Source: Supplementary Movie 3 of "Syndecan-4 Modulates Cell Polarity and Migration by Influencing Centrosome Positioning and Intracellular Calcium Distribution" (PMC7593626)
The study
The authors use C2C12 mouse myoblasts stably expressing shRNA against syndecan-4, a transmembrane heparan sulfate proteoglycan, and test what this protein does in directional cell migration and cell polarity.

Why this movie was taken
It is part of the live-cell comparison of the lines beside a cell-free gap. If the match is right, the cells are shSDC4#1 (syndecan-4 knockdown). Cells were plated in a two-well silicone insert (defined gap 500 µm), kept in serum-reduced medium for 24 h to suppress division, and filmed after insert removal. Greyscale, single panel; white shows nuclei (Hoechst 33342); cell bodies are not labelled. 20x objective, one image every 20 min for 8 h; 1 s of movie is 1 h. A clock reads 8h in the last frame. No scale bar.

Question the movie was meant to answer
How do the nuclei of these cells move over 8 h, and does the cell-free gap change?

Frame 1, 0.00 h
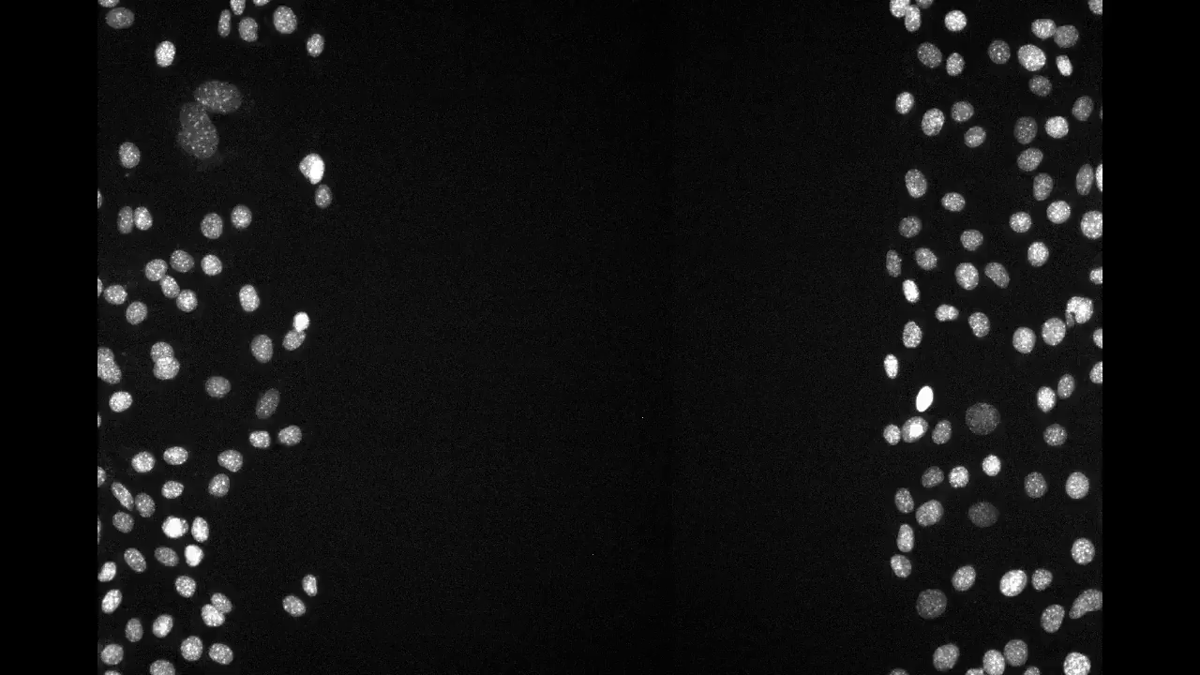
Two sheets of C2C12 mouse myoblasts face each other across empty substrate, just released from the silicone walls that confined them. Myoblasts normally enter such a space by pushing out Rac-driven lamellipodia, anchoring them to matrix through integrins, and pulling the nucleus along behind. Syndecan-4 works beside integrins as a matrix receptor, and in other cells it helps confine Rac1 activity to the leading edge. If these are the knockdown cells, the test is whether they still advance directionally when it is depleted. Hoechst reports only nuclei, so protrusions could already reach into the gap unseen.

For now no nuclei occupy the gap. One front is nearly straight, with several nuclei elongated along the border, probably a legacy of the insert wall; the opposite front is ragged, with a few cells ahead of the rest. Most nuclei are smooth ovals with the punctate chromocenters of mouse heterochromatin, typical of interphase, and I see no clear metaphase plates, which fits serum reduction: later gap filling should owe more to migration than division. A few large, faint nuclei probably belong to flattened, possibly polyploid cells, while some small, intensely stained ones have condensed chromatin and may be dying. Direction and speed cannot be judged yet.

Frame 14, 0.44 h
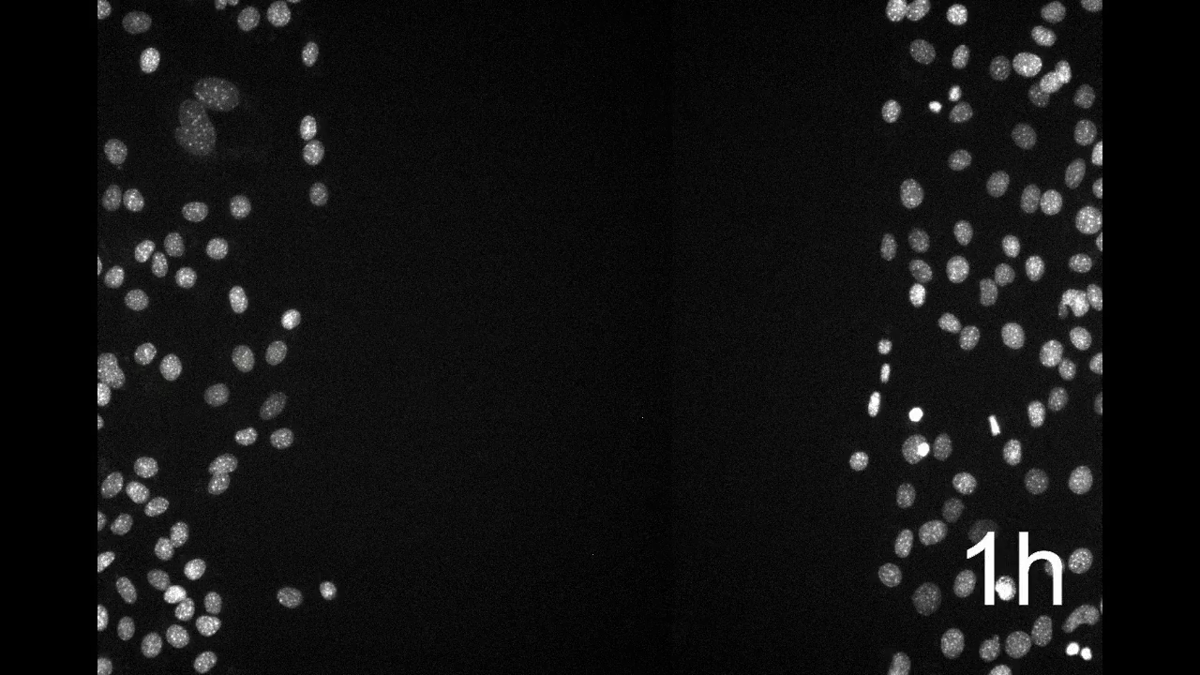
The myoblasts are moving, but the gap has barely narrowed. Between images nuclei shift in varied directions, within the sheets as well as at the borders. The clearest advance is on the straighter front, where one nucleus has moved about a nuclear length or two ahead, probably drawn along by actomyosin behind a protrusion Hoechst cannot show. Much of the opposite border has hardly moved. The clock reads 1 h, but this is a single image step, so I would not estimate speed.

Some cells also seem to be dividing despite serum reduction. A narrow, dense chromatin bar lies where a large, faint, granular nucleus was, probably a metaphase plate seen edge-on. Two pairs of small, bright chromatin bodies have appeared near former single nuclei, consistent with late mitosis, though apoptotic condensation is possible. This corrects my opening view: division is not negligible, and at least one large, pale nucleus may have been preparing for mitosis rather than polyploid.

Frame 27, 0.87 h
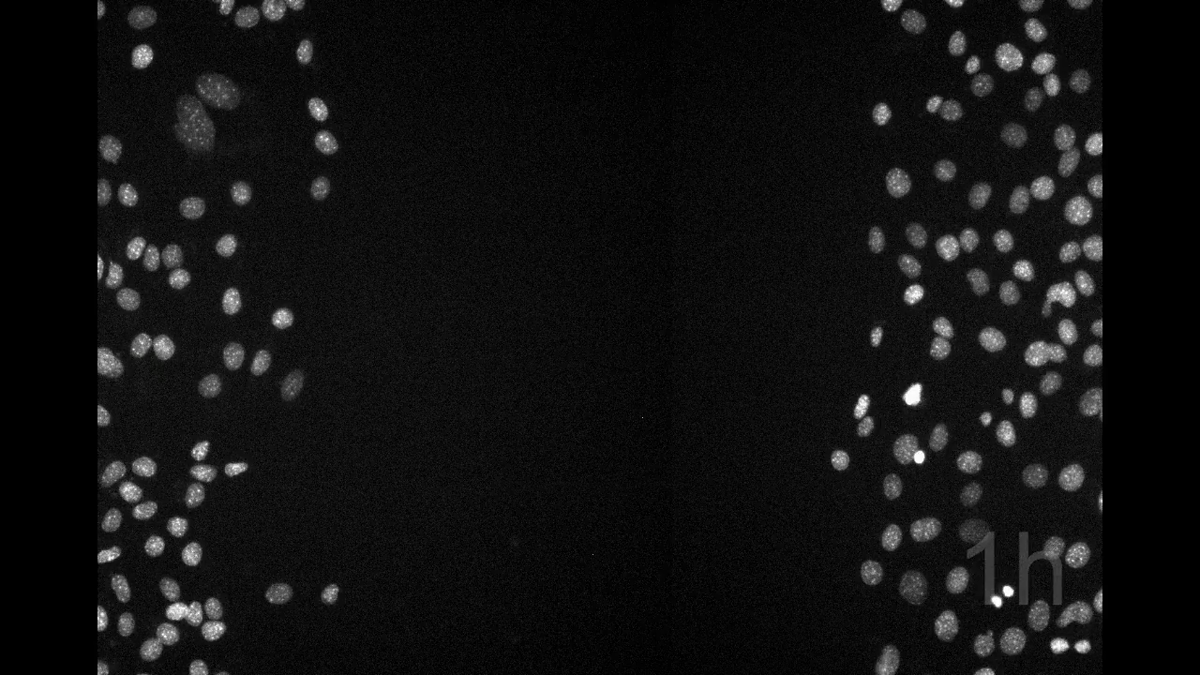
Several myoblasts in the straighter sheet are completing mitosis, so serum reduction has slowed proliferation only incompletely. The metaphase plate has resolved into two small, separated daughter nuclei, and the two earlier bright pairs have moved apart, swelled and become granular as chromatin decondenses. That favours telophase over the apoptosis I left open. A bright, mottled nucleus, probably prophase or prometaphase, has been replaced by a tight pair of compact chromatin masses, consistent with anaphase or telophase. Two other intense bodies have not visibly split, and one or both may be dying.

Migration is still poorly coordinated. The leading cell of the straighter front has advanced about one nuclear width, but most nuclei in both sheets share a small shift the same way, about a third of a width, probably stage drift, which inflates this gain. On the ragged front a few nuclei advance, while others seem to retreat into the sheet, leaving a notch, though the single image step makes identities there uncertain. The gap stays open; without control cells, I cannot attribute this to syndecan-4 loss.

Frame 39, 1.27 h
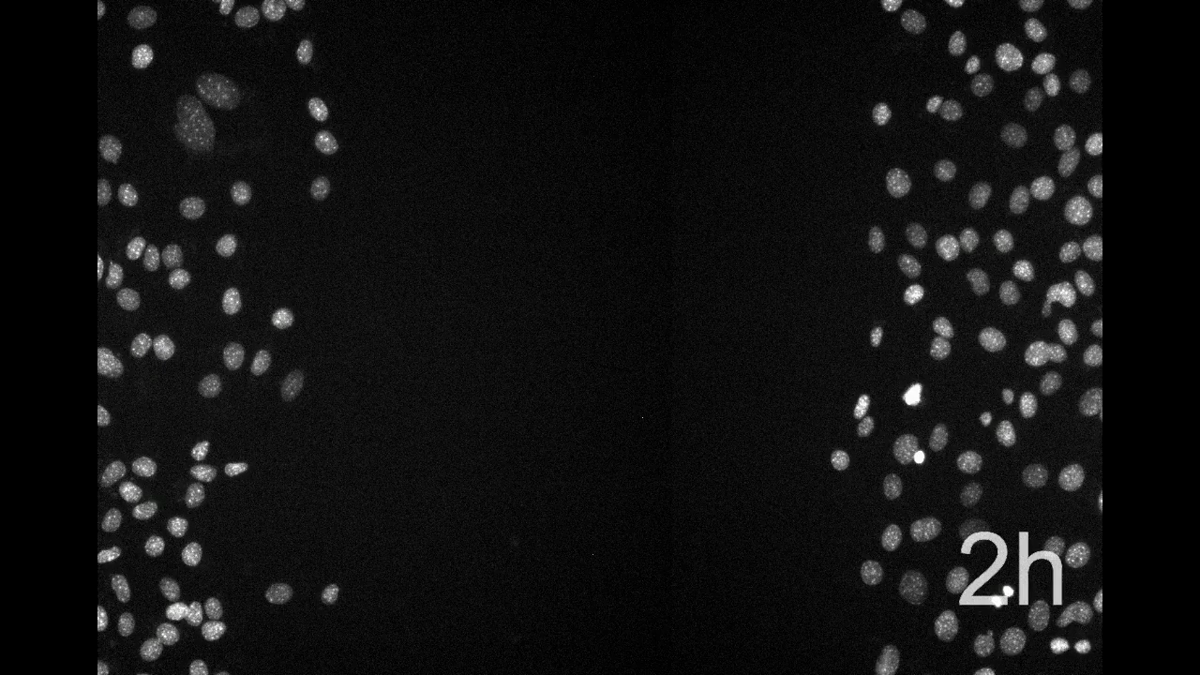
This interval gives no new information about the myoblasts: every nucleus, at both fronts and deep in the sheets, keeps exactly the same position, shape and chromatin texture while only the clock moves on to 2 h. Living C2C12 cells would not hold this still, since nuclei shifted visibly between the earlier images. The tight pair of condensed chromatin masses is a good internal check: cells in anaphase or telophase normally separate and begin decondensing within tens of minutes, yet this pair is unchanged. The same exposure is still on display, so the unchanged gap is not evidence that migration has stalled or that syndecan-4 loss has stopped the fronts.

For the same reason, the intense bodies that have stayed compact are no more likely to be dying than before. The next new image should show whether they split, fragment or persist.

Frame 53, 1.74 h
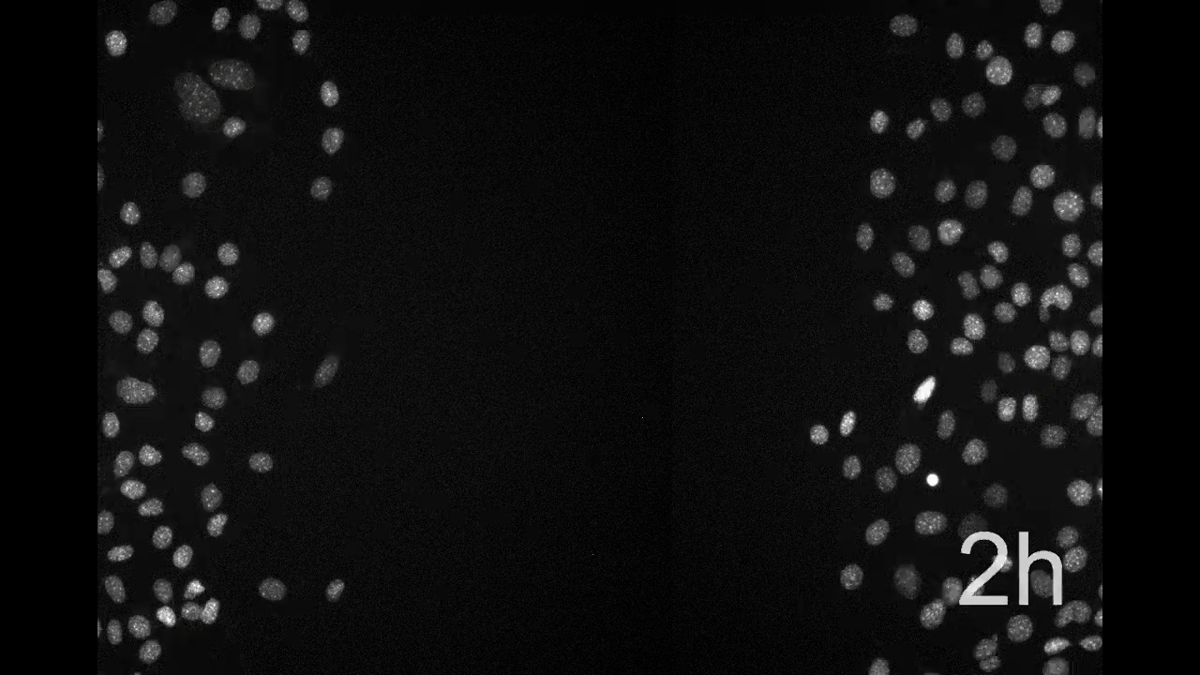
The myoblasts are moving again, supporting the view that the last pause was a repeated exposure. Across two new images the straighter front advances slowly: most border nuclei gain about half to one nuclear width, and the leader remains foremost. The ragged front is less coordinated: one nucleus moves out by more than its own length and becomes slender, probably as its cell stretches behind an unseen protrusion, while two neighbours slip back. Another nucleus appears to travel along the border rather than into the gap. So the cells are motile, but their direction is poorly shared; whether syndecan-4 loss, and hence poorly confined Rac1, causes this needs the control lines.

The tight chromatin pair has separated and enlarged, and an earlier daughter pair has become larger and fainter, consistent with late mitosis and return to interphase. The two intense bodies now differ. The smaller stays dense, compact and unsplit at a fraction of normal nuclear size, which favours a pyknotic, dying cell over mitosis. The larger, which briefly has a small speck beside it, is spindle-shaped, mottled and nearly as large as its neighbours, so it is more likely a strongly stained living nucleus than a dying one.

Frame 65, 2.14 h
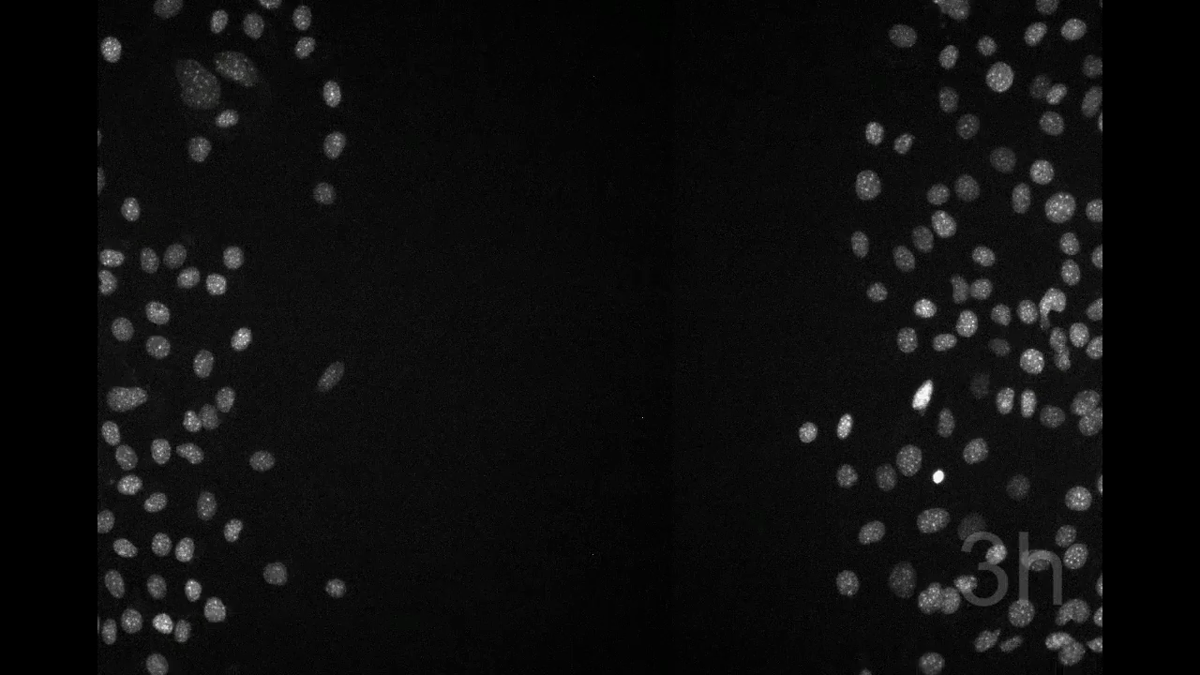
The two sheets are closing the gap, but slowly and unequally. On the straighter front most border nuclei moved forward by about a quarter to three-quarters of a nuclear width in one new image, and the leader is still ahead. The foremost nuclei of the ragged front gained even less. The two fronts moved in opposite directions, so simple stage drift cannot explain both small advances.

Just behind the ragged edge, one nucleus fell back by about a nuclear width, a second probably did too, and another travelled along the border. In the opposite sheet a faint nucleus moved away from the gap. Leading cells therefore keep their ground while followers change direction, perhaps because protrusions are poorly confined to the gap side. Control cells would have to show whether syndecan-4 matters here.

I see no new mitosis. The side-by-side daughter nuclei stay separate. The smaller intense body remains condensed without dividing and is now slightly oval; passive displacement of a dying cell could explain its shift. The larger one keeps near-normal nuclear size and a mottled texture, fitting a living nucleus.

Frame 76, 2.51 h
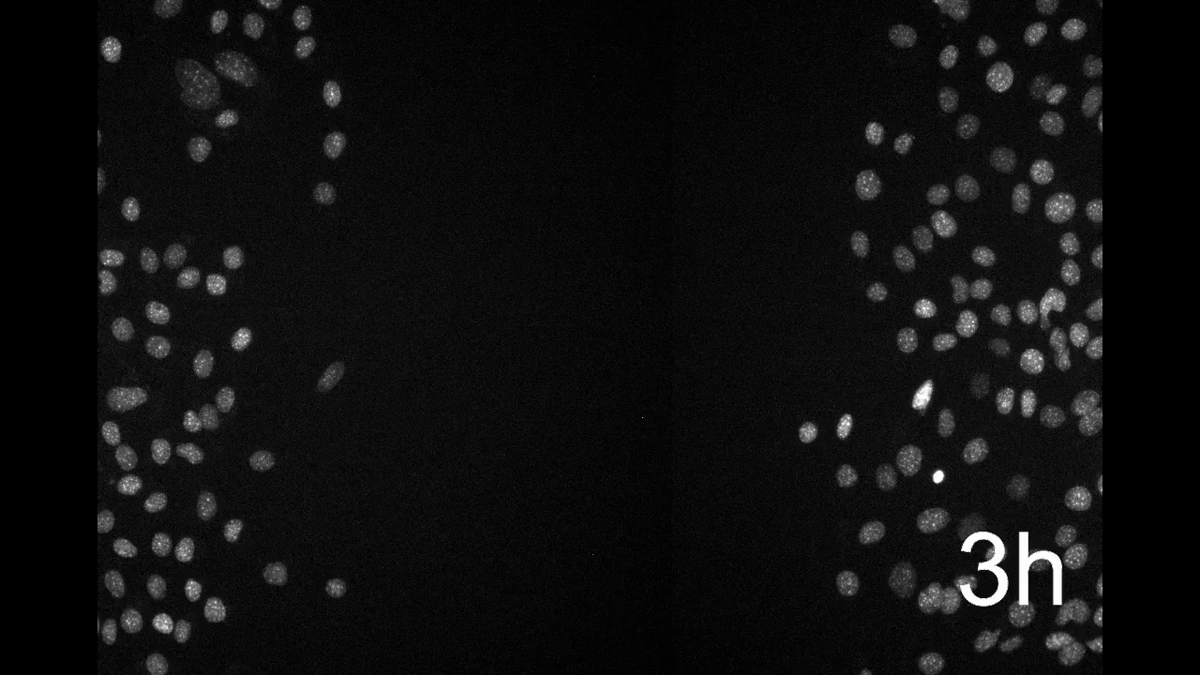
The myoblasts give no new information here: every nucleus on both fronts and deeper in the sheets keeps its position, outline and chromocenter pattern while the clock settles on 3 h. As in the earlier pause, one exposure is still on display, since these nuclei moved between all the distinct images. The unchanged gap therefore says nothing about migration stalling or about syndecan-4, and the leading cells' progress stays as it was.

The held image does let the two intense bodies be compared. The smaller is uniformly dense and far below normal nuclear size, as expected of a pyknotic, dying cell. The larger, spindle-shaped one is nearly as long as its neighbours and mottled with chromocenters, as expected of a compressed or strongly stained living nucleus. Fragmentation of the first, or independent movement of the second, in later images would help to confirm both readings.

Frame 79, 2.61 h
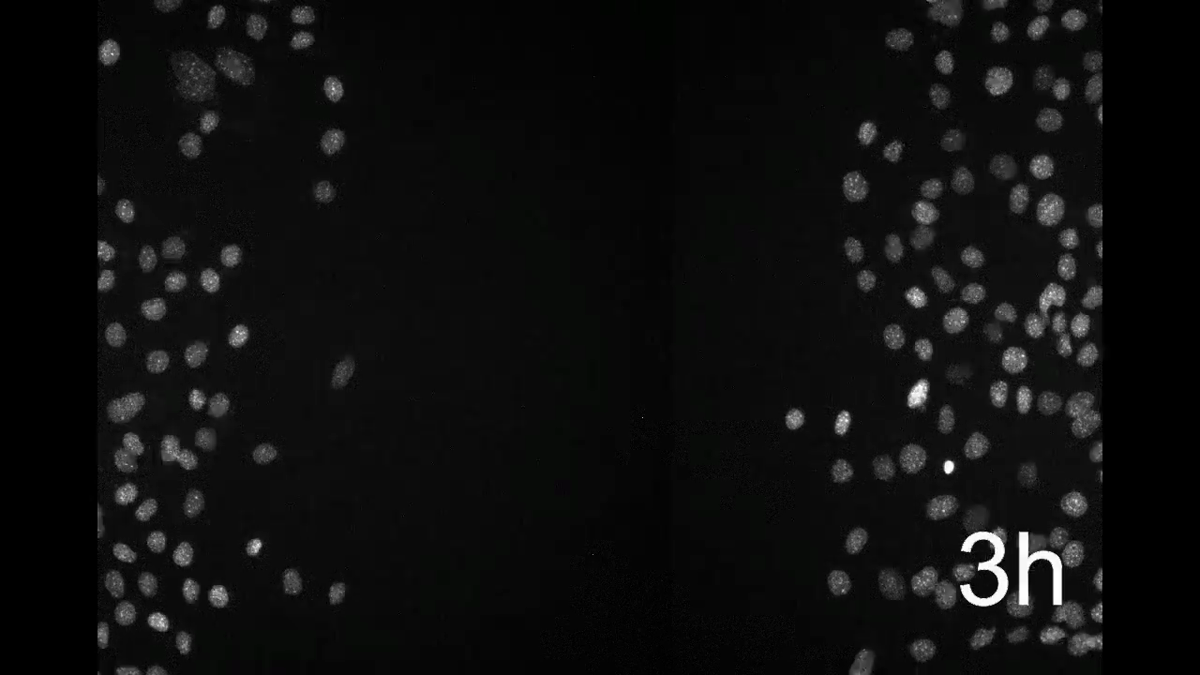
The sheets have resumed moving, and the straighter one advances more consistently. Over this one new exposure most of its border nuclei move toward the gap by a quarter to three-quarters of a nuclear width, the leader included, although its nearest neighbour barely moves. Some followers advance at least as far, so falling back is not a fixed property of followers. A small shared drift, under a fifth of a width, may inflate this gain.

The ragged front stays divided: the slender nucleus and one farther along the border move outward, but three aligned border nuclei hardly progress and several behind them slip back. These myoblasts can clearly pull their nuclei forward but share direction poorly, for reasons this movie alone cannot identify. One nucleus near this edge probably moved outward while becoming small and bright, perhaps condensing for mitosis or death.

The larger intense nucleus is now broader and still mottled, favouring a living cell. The small dense one shifts away from the gap with some neighbours, consistent with passive carriage of a dying cell.

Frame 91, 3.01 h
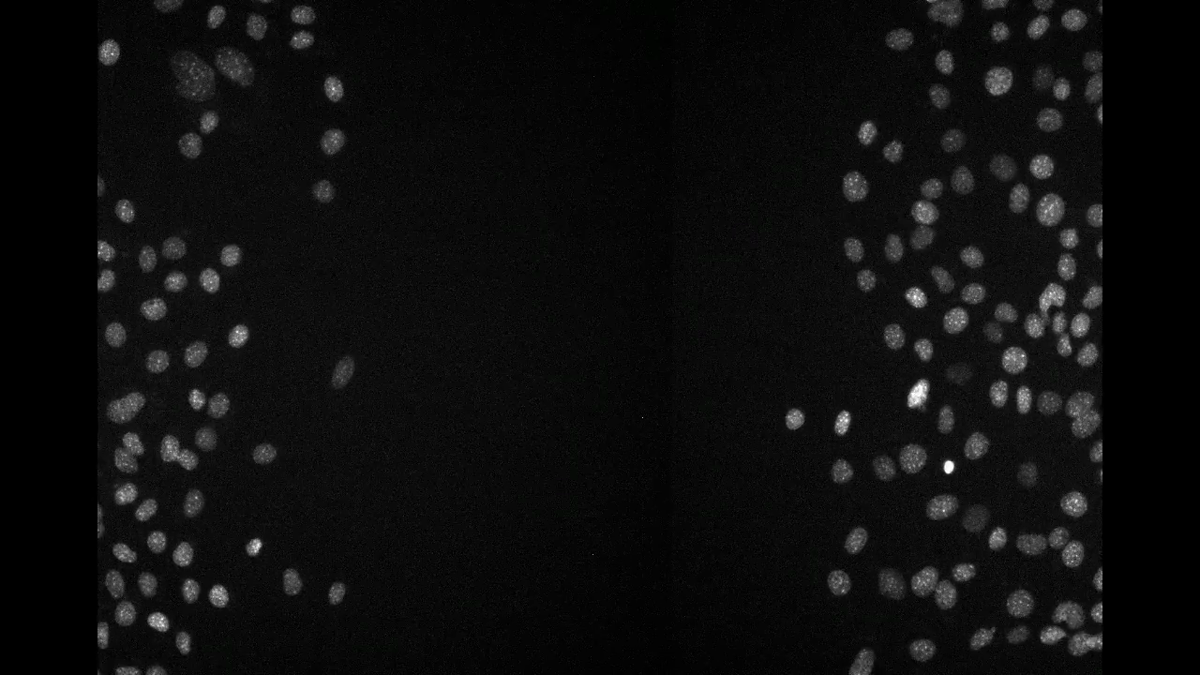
The myoblasts give no new information on migration: the leaders, the slender nucleus on the ragged front and the followers in both sheets all keep their positions and outlines. As in the earlier pauses, one exposure is probably still on display, so this stillness says nothing about stalling or about syndecan-4.

The fading clock uncovers part of the straighter sheet, where the nuclei are mostly oval with distinct chromocenters, as in interphase, and none looks like a metaphase plate or separating chromatin. One is indented, perhaps bent by neighbours or by its own cytoskeleton, though two overlapping nuclei could look the same.

The larger intense nucleus is still mottled, unlike the uniformly dense small body, which keeps a living cell the better reading for the first and pyknosis for the second. The small bright nucleus near the ragged front neither splits nor fragments here, but in a held image that cannot separate mitosis from death.

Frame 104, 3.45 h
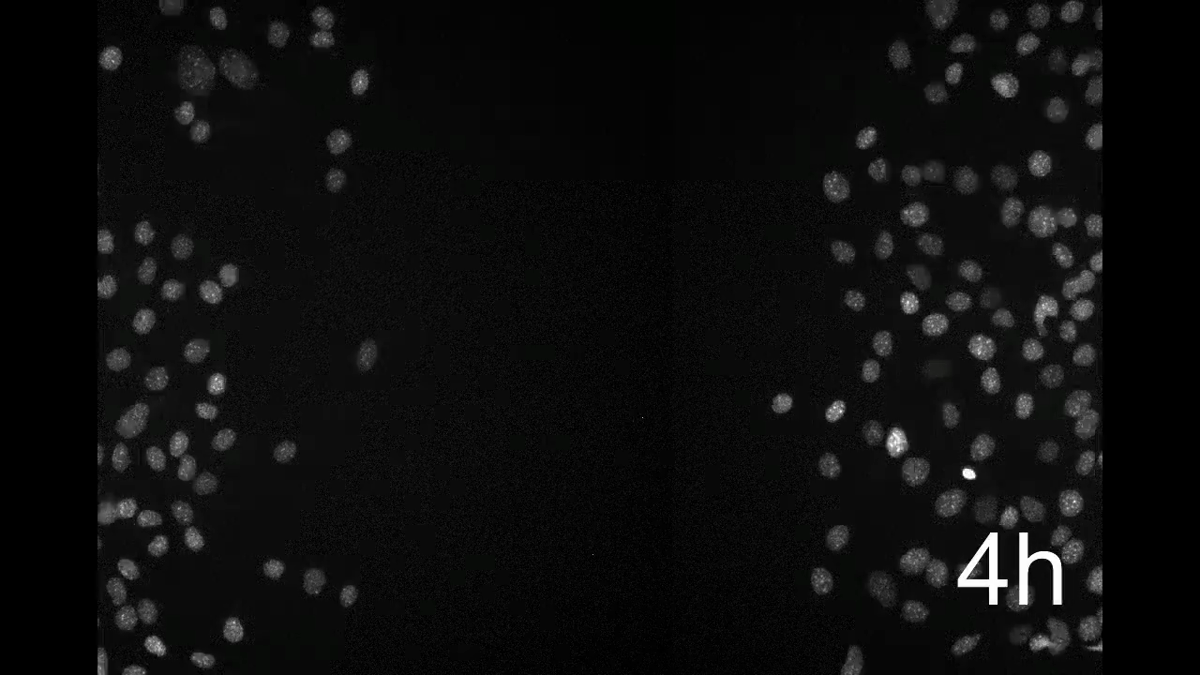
Both myoblast sheets are moving into the gap, and over these two new exposures the ragged front is no longer the slower one. Its slender nucleus and several other border nuclei gain about half to just over one nuclear width, though one of the three aligned nuclei barely moves. The straighter front mostly gains about half to nearly one, leader included. Opposite directions rule out drift as the common cause, so the ragged front's poor progress was not lasting. A wide space remains.

Deep in the straighter sheet, one early division looks incompletely resolved. The two daughters that first appeared as a bright pair near 0.44 h have become teardrops, each drawing out a thin Hoechst-positive tail toward the other. A chromatin bridge stretched as the daughters crawl apart is the likeliest explanation, although mechanically drawn-out nuclei could look similar.

The small bright nucleus near the ragged edge has enlarged and dimmed without splitting while moving gapward, so temporary compression as its cell moved now seems likelier than mitosis or death. The larger intense nucleus moves about two nuclear lengths past slower neighbours, still mottled, so its cell is probably alive. The dense body turns and shifts away from the gap, still consistent with a carried pyknotic cell.

